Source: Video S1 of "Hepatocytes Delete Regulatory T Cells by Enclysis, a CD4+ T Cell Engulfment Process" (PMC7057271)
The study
The authors co-culture human lymphocytes with primary human hepatocytes or hepatoma cell lines, mainly Huh-7, and use live and fixed microscopy to study how the two cell types interact.

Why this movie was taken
It is a confocal time-lapse of T cells co-cultured with hepatoma cells (probably Huh-7), with no drug treatment mentioned. It is one 3D view displayed in Zeiss Zen. Hepatoma cell material is green; whether this is CellTracker CMFDA or a GFP line is not stated. Blue is probably T cells labelled with the CellTracker dye BMQC, as elsewhere in the paper. The red label is not explained. Axes are in µm: about 75 (X) by 58 (Y) by 12 (Z). A white arrow is drawn on one blue body at the start. Frame interval and total duration are not given.

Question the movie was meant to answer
How do a T cell and the hepatoma cell it contacts behave over time, in position, shape and cell surface?

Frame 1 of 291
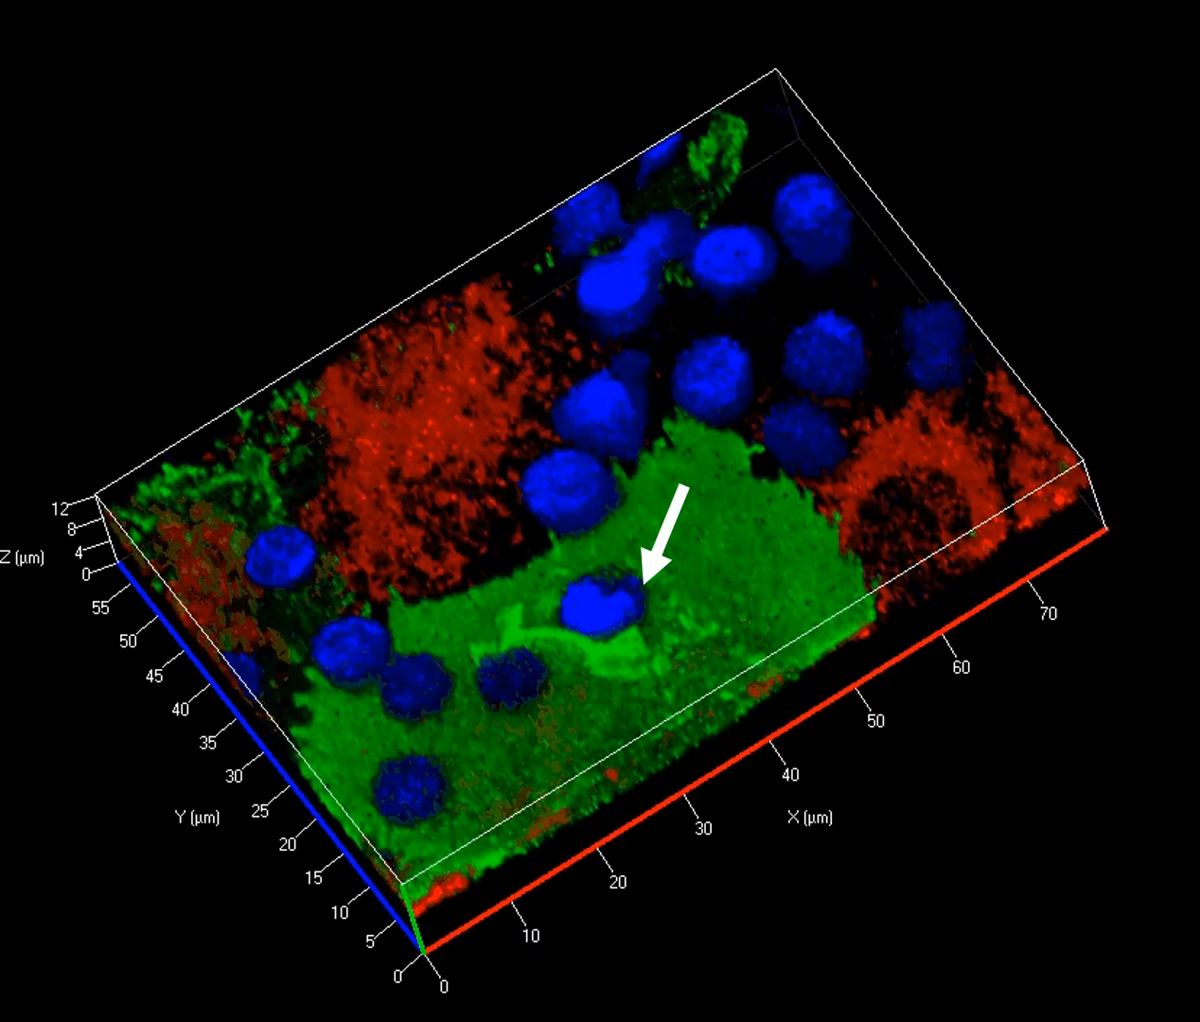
Human T cells are sharing a culture with flat, adherent hepatoma cells, probably Huh-7, as a simplified version of the lymphocyte-hepatocyte contact that occurs in liver. T cells crawl by actin-driven protrusion and grip target cells through adhesion receptors such as LFA-1 binding ICAM-1. Epithelial cells can answer with membrane ruffles or cups, and hepatocytes and hepatoma cells are known to take in whole, live CD4+ T cells (PMC7247839). The movie asks whether a contacted T cell crawls on, stays, or is enclosed, and what the hepatoma surface does around it.

At the start, one labelled hepatoma cell spreads broadly, its fringed margin suggesting retraction fibres or small protrusions. The arrowed T cell already lies within its outline, bright except for a dim, notched far side. Beside it the hepatoma cell carries a brighter curved ridge, probably a raised membrane fold, so its surface may be responding locally. This view alone cannot say how deep the T cell sits, but a companion cross-section of the same time point shows it resting in a shallow hollow of the hepatoma sheet, with a wall rising on one side and its top beyond the imaged volume. Dimmer T cells nearby may lie deeper or hold less dye. Most T cells are rounded, but one away from this cell has an extension suggestive of a migrating cell's tail, unless two cells overlap. The granular label fills neighbouring hepatoma cells and spares a round, probably nuclear area in one, as a cytoplasmic dye would.

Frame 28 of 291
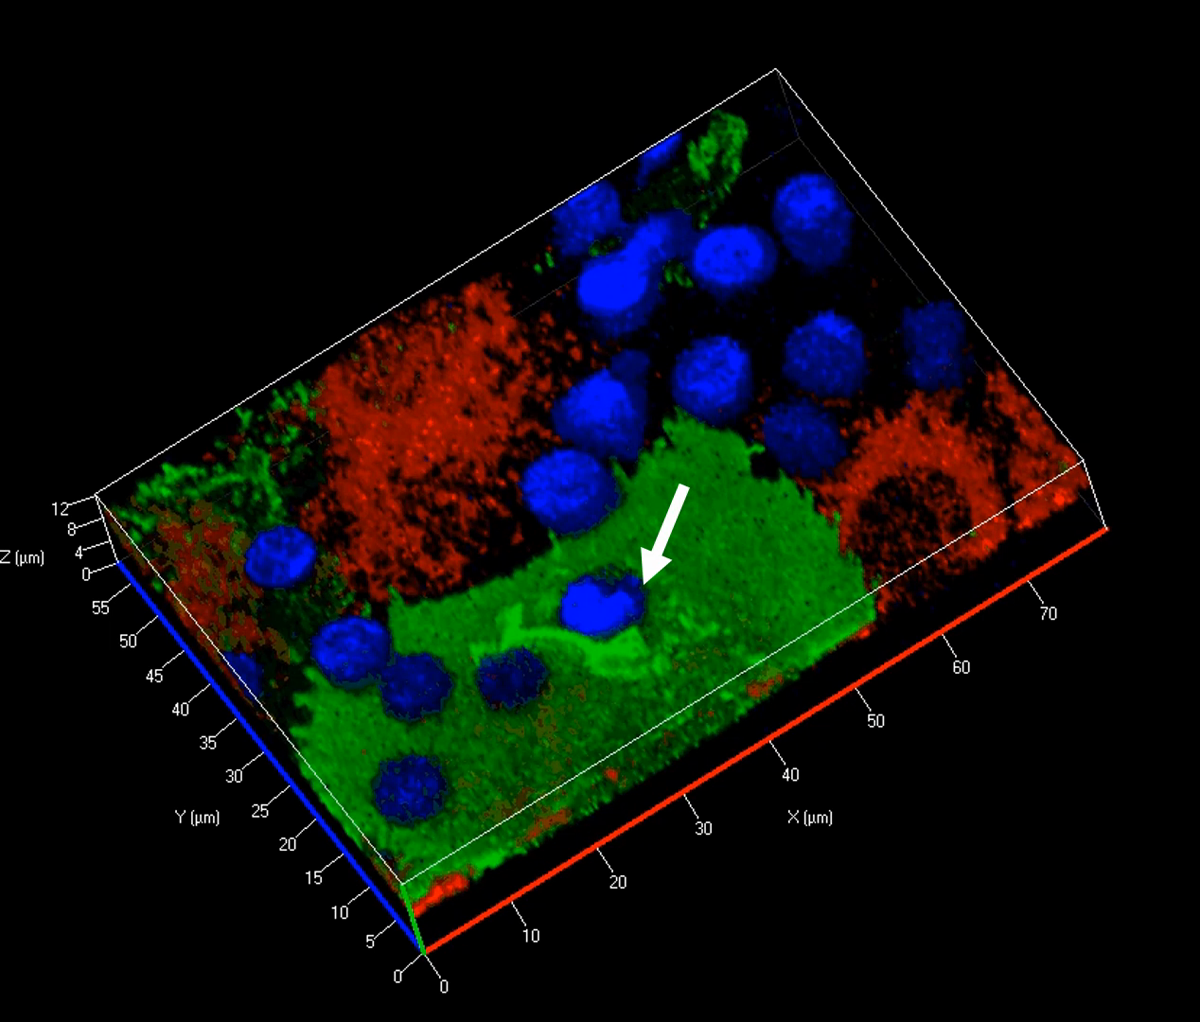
Neither the T cells nor the hepatoma cells visibly change over this interval. The arrowed T cell keeps its place and its notched contour, the hepatoma cell keeps the curved ridge beside it, and even the fine granules in neighbouring cells and the fringe at the hepatoma margin stay exactly where they were. In living cells, organelles and thin protrusions usually jitter within seconds to minutes, so such complete stillness probably means that a single time point is being held on screen to introduce the arrowed cell, although very closely spaced time points cannot be excluded.

The interval therefore does not show that the T cell is firmly attached or trapped, or that the hepatoma ridge is a stable structure. Likewise, the unchanged extension on the distant T cell does not help decide between a migrating cell's tail and two overlapping cells.

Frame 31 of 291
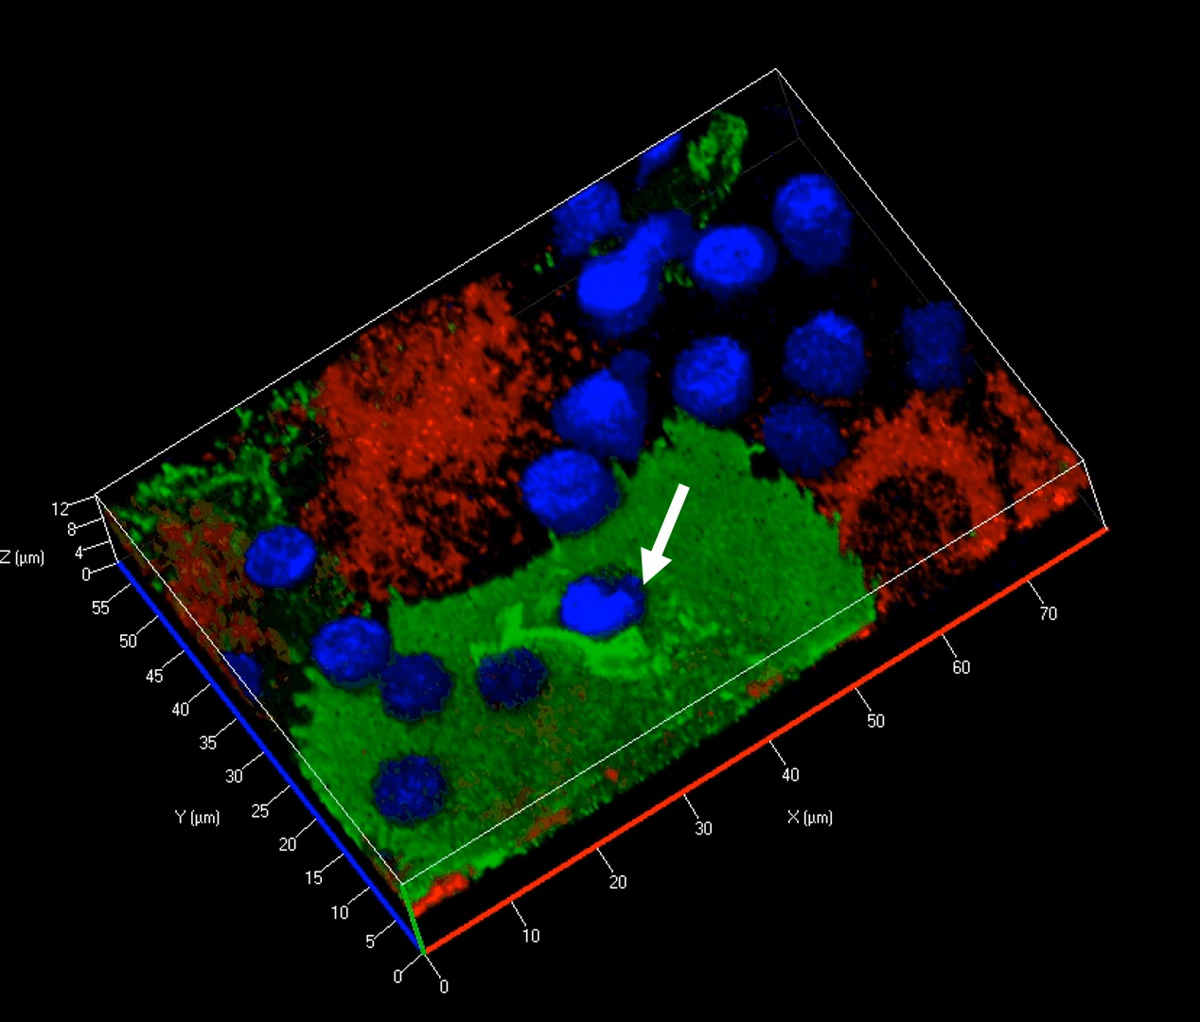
The T cells and hepatoma cells again show no visible change. The arrowed T cell, the curved hepatoma ridge beside it and the granules in neighbouring cells all hold their positions, so this is probably still the same held time point and says nothing yet about how firmly the T cell is attached.

The still view does refine the reading of the contact. The arrowed T cell's notch is not a clean bite out of its body: its far side continues as a dimmer rim. This rim carries almost no hepatoma label, far less than the surrounding sheet, so a hepatoma layer is probably not lapping over it. The T cell may instead slope down there or hold less dye, as it would where a nucleus or another dye-poor region lies. The hepatoma response at this moment is therefore the fold on the near side, with no sign yet of a cover.

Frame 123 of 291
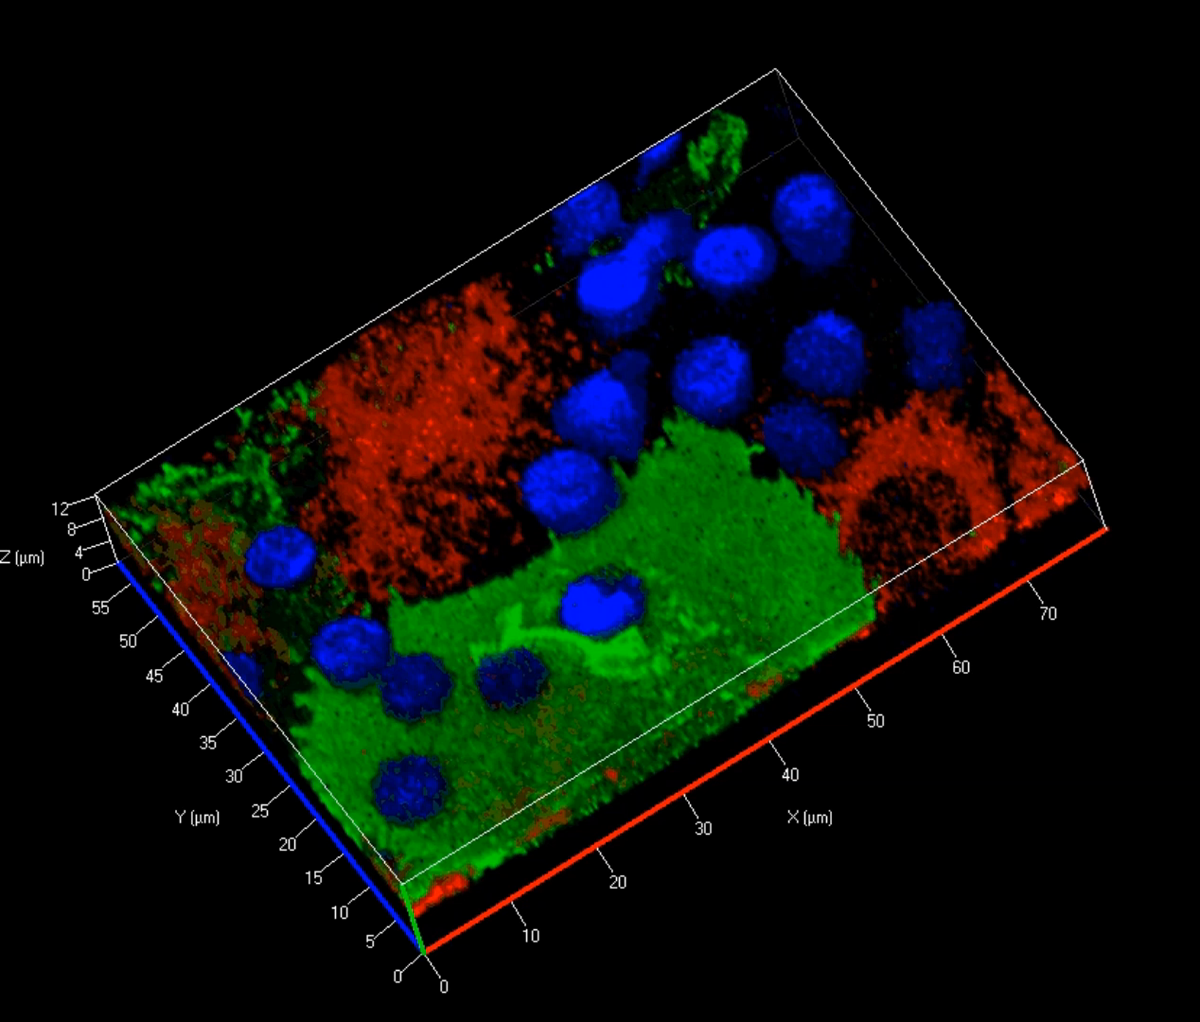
The T cells and the hepatoma cells still show no visible change: the contacted T cell, the curved hepatoma ridge and the granules in neighbouring cells all match the earlier view. The only thing that changes is the pointer, which fades away, so this is very probably still the introductory held time point. The stillness therefore says nothing about how long the contact lasts or how firmly the T cell is held.

With the pointer gone, the far side of the contact is easier to read. The T cell's dim rim continues around that side, and the hepatoma surface just beyond it is fairly even, with no raised fold like the bright ridge on the near side. The hepatoma cell's visible surface relief is thus lopsided around the T cell, which would fit a local ruffle or a partial cup better than a complete collar. A fold that was there before the T cell arrived would look the same.

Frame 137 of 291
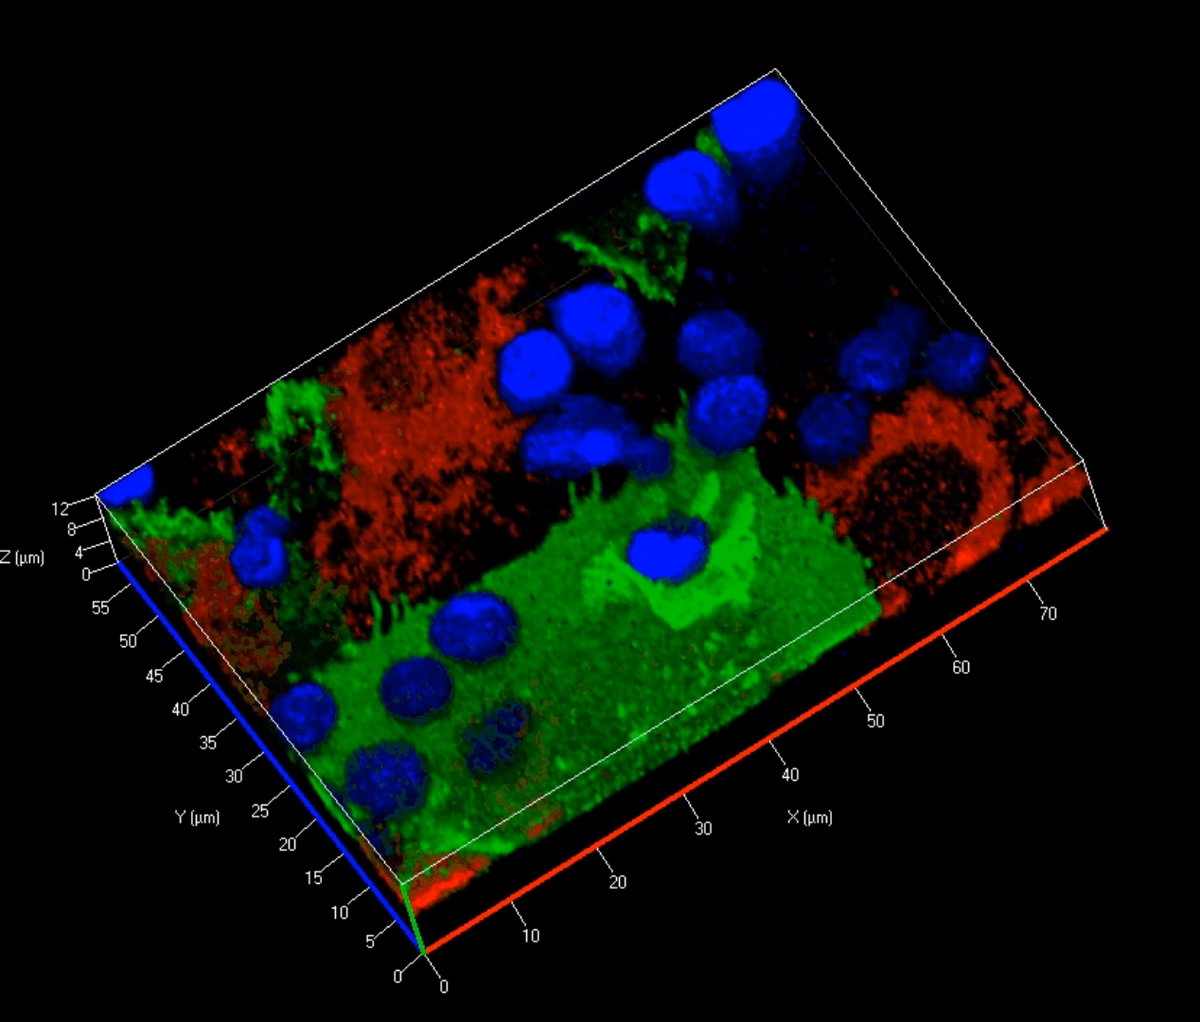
The T cells are now moving, and the contacted one has shifted by roughly its own diameter, about 8 µm, across the hepatoma cell while staying within its outline. Large features of the neighbouring cells stay nearly in place, so this is not sample drift. The recording clock shown in companion movies puts about 10 minutes between time points, so the net shift is slow for a freely crawling T cell, though its path in between is unseen. Whether it crawled or was carried is unclear: it stays compact, with no obvious tail.

The hepatoma surface has remodelled with it. The old curved ridge is gone, and a broader fold now borders the T cell's near side and sends strips along its flank. This weakens my earlier alternative of a pre-existing fold and favours a local, probably actin-driven ruffle or partial cup. The dim, notched side also travelled with the T cell, arguing against a fixed dent and fitting a feature of the T cell itself. Full enclosure is not shown.

The hepatoma margin now bears longer spikes, probably filopodia or retraction fibres. Outside it, T cells have rearranged, but the gap is too long to track each one.

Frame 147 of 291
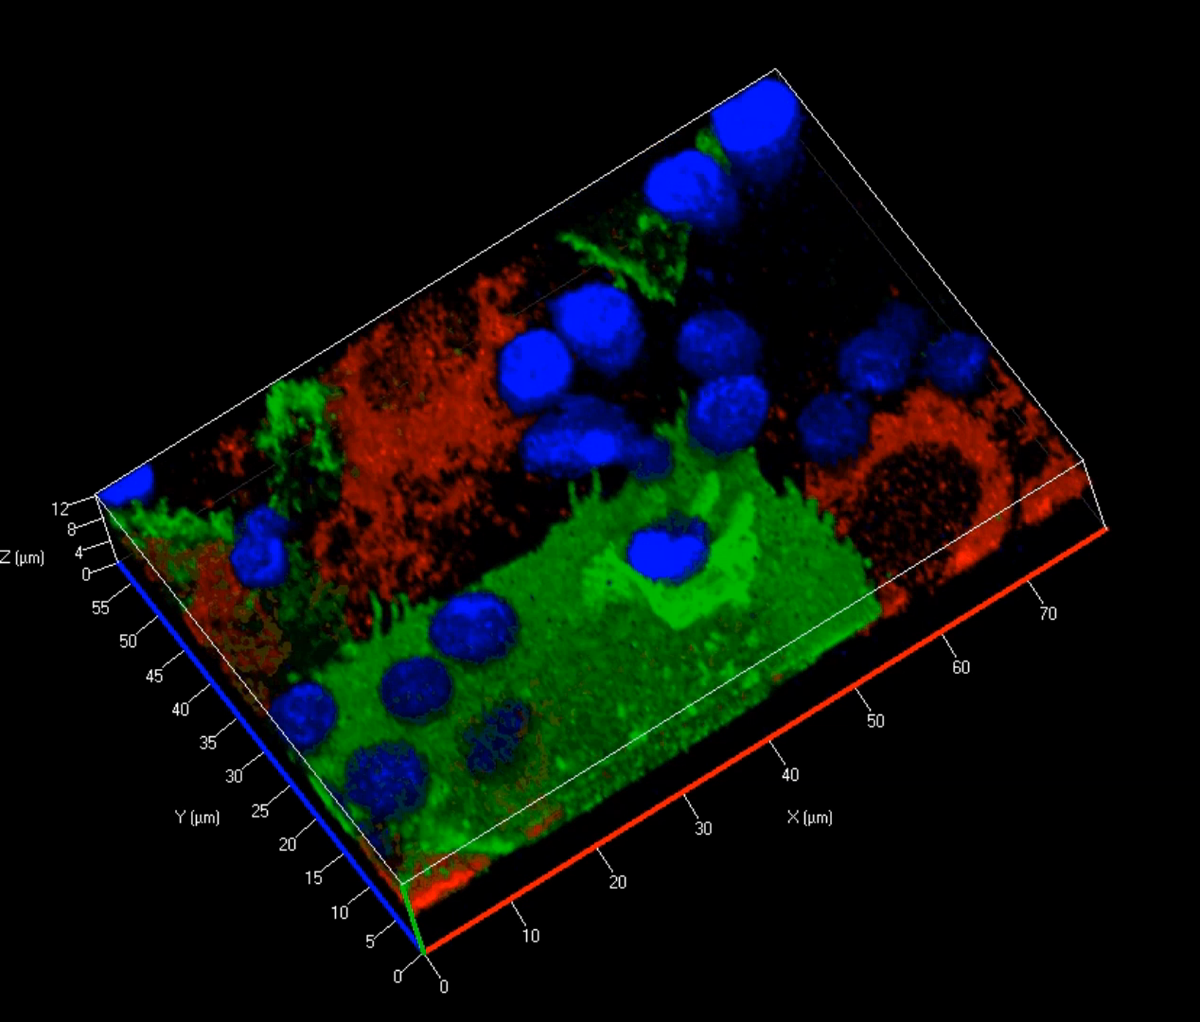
Neither the T cells nor the hepatoma cell visibly changes over this interval. The contacted T cell, the fold and strips beside it, the marginal spikes and even the neighbours' fine granules all match, so this is probably one recorded time point held on screen. The movie therefore seems to advance in jumps, and the stillness does not show that the T cell has stopped or that the fold has stabilised.

The held view does clarify the contact. The hepatoma fold stands along the T cell's near side and flanks, and the dim, notched side faces away from it. That dim side still carries little hepatoma label, so uneven T cell dye or a lower surface explains it better than a hepatoma cover. A companion cross-section of this time point shows the T cell in a hollow between two hepatoma walls that rise to the top of the imaged volume. The fold therefore borders the T cell as a cup or ruffle, but what happens above that limit cannot be seen.

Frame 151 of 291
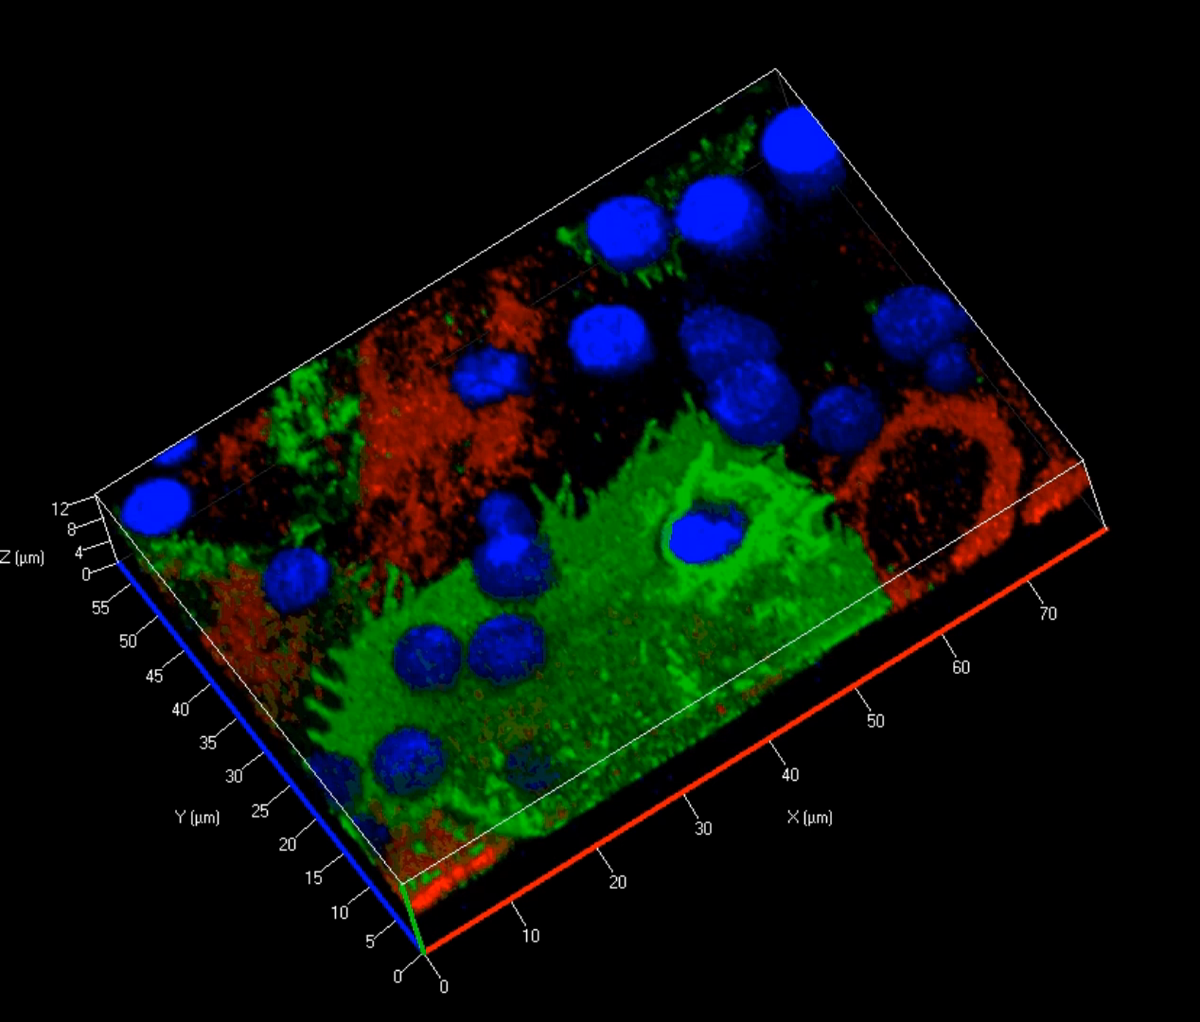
The hepatoma cell has reshaped its surface around the contacted T cell again, and its label now surrounds that cell almost completely. The broad near-side fold has given way to a thin rim hugging one flank, while thicker, branching folds spread from the other toward the hepatoma margin. This corrects my earlier preference for a partial cup over a collar. Actin-driven ruffling probably powers the change, though a T cell pressing into the surface could also raise a rim.

The T cell has moved about half its diameter but stays compact, still notched on its far side, and within this rim. Other T cells have rearranged more, so the contacted one may be partly confined, although it is not immobile. Its bright face shows no hepatoma label, but the top of the imaged volume slices through the T cell, so closure above cannot be judged. The change came in one jump of about 10 minutes, long enough for several ruffles to rise and fall unseen.

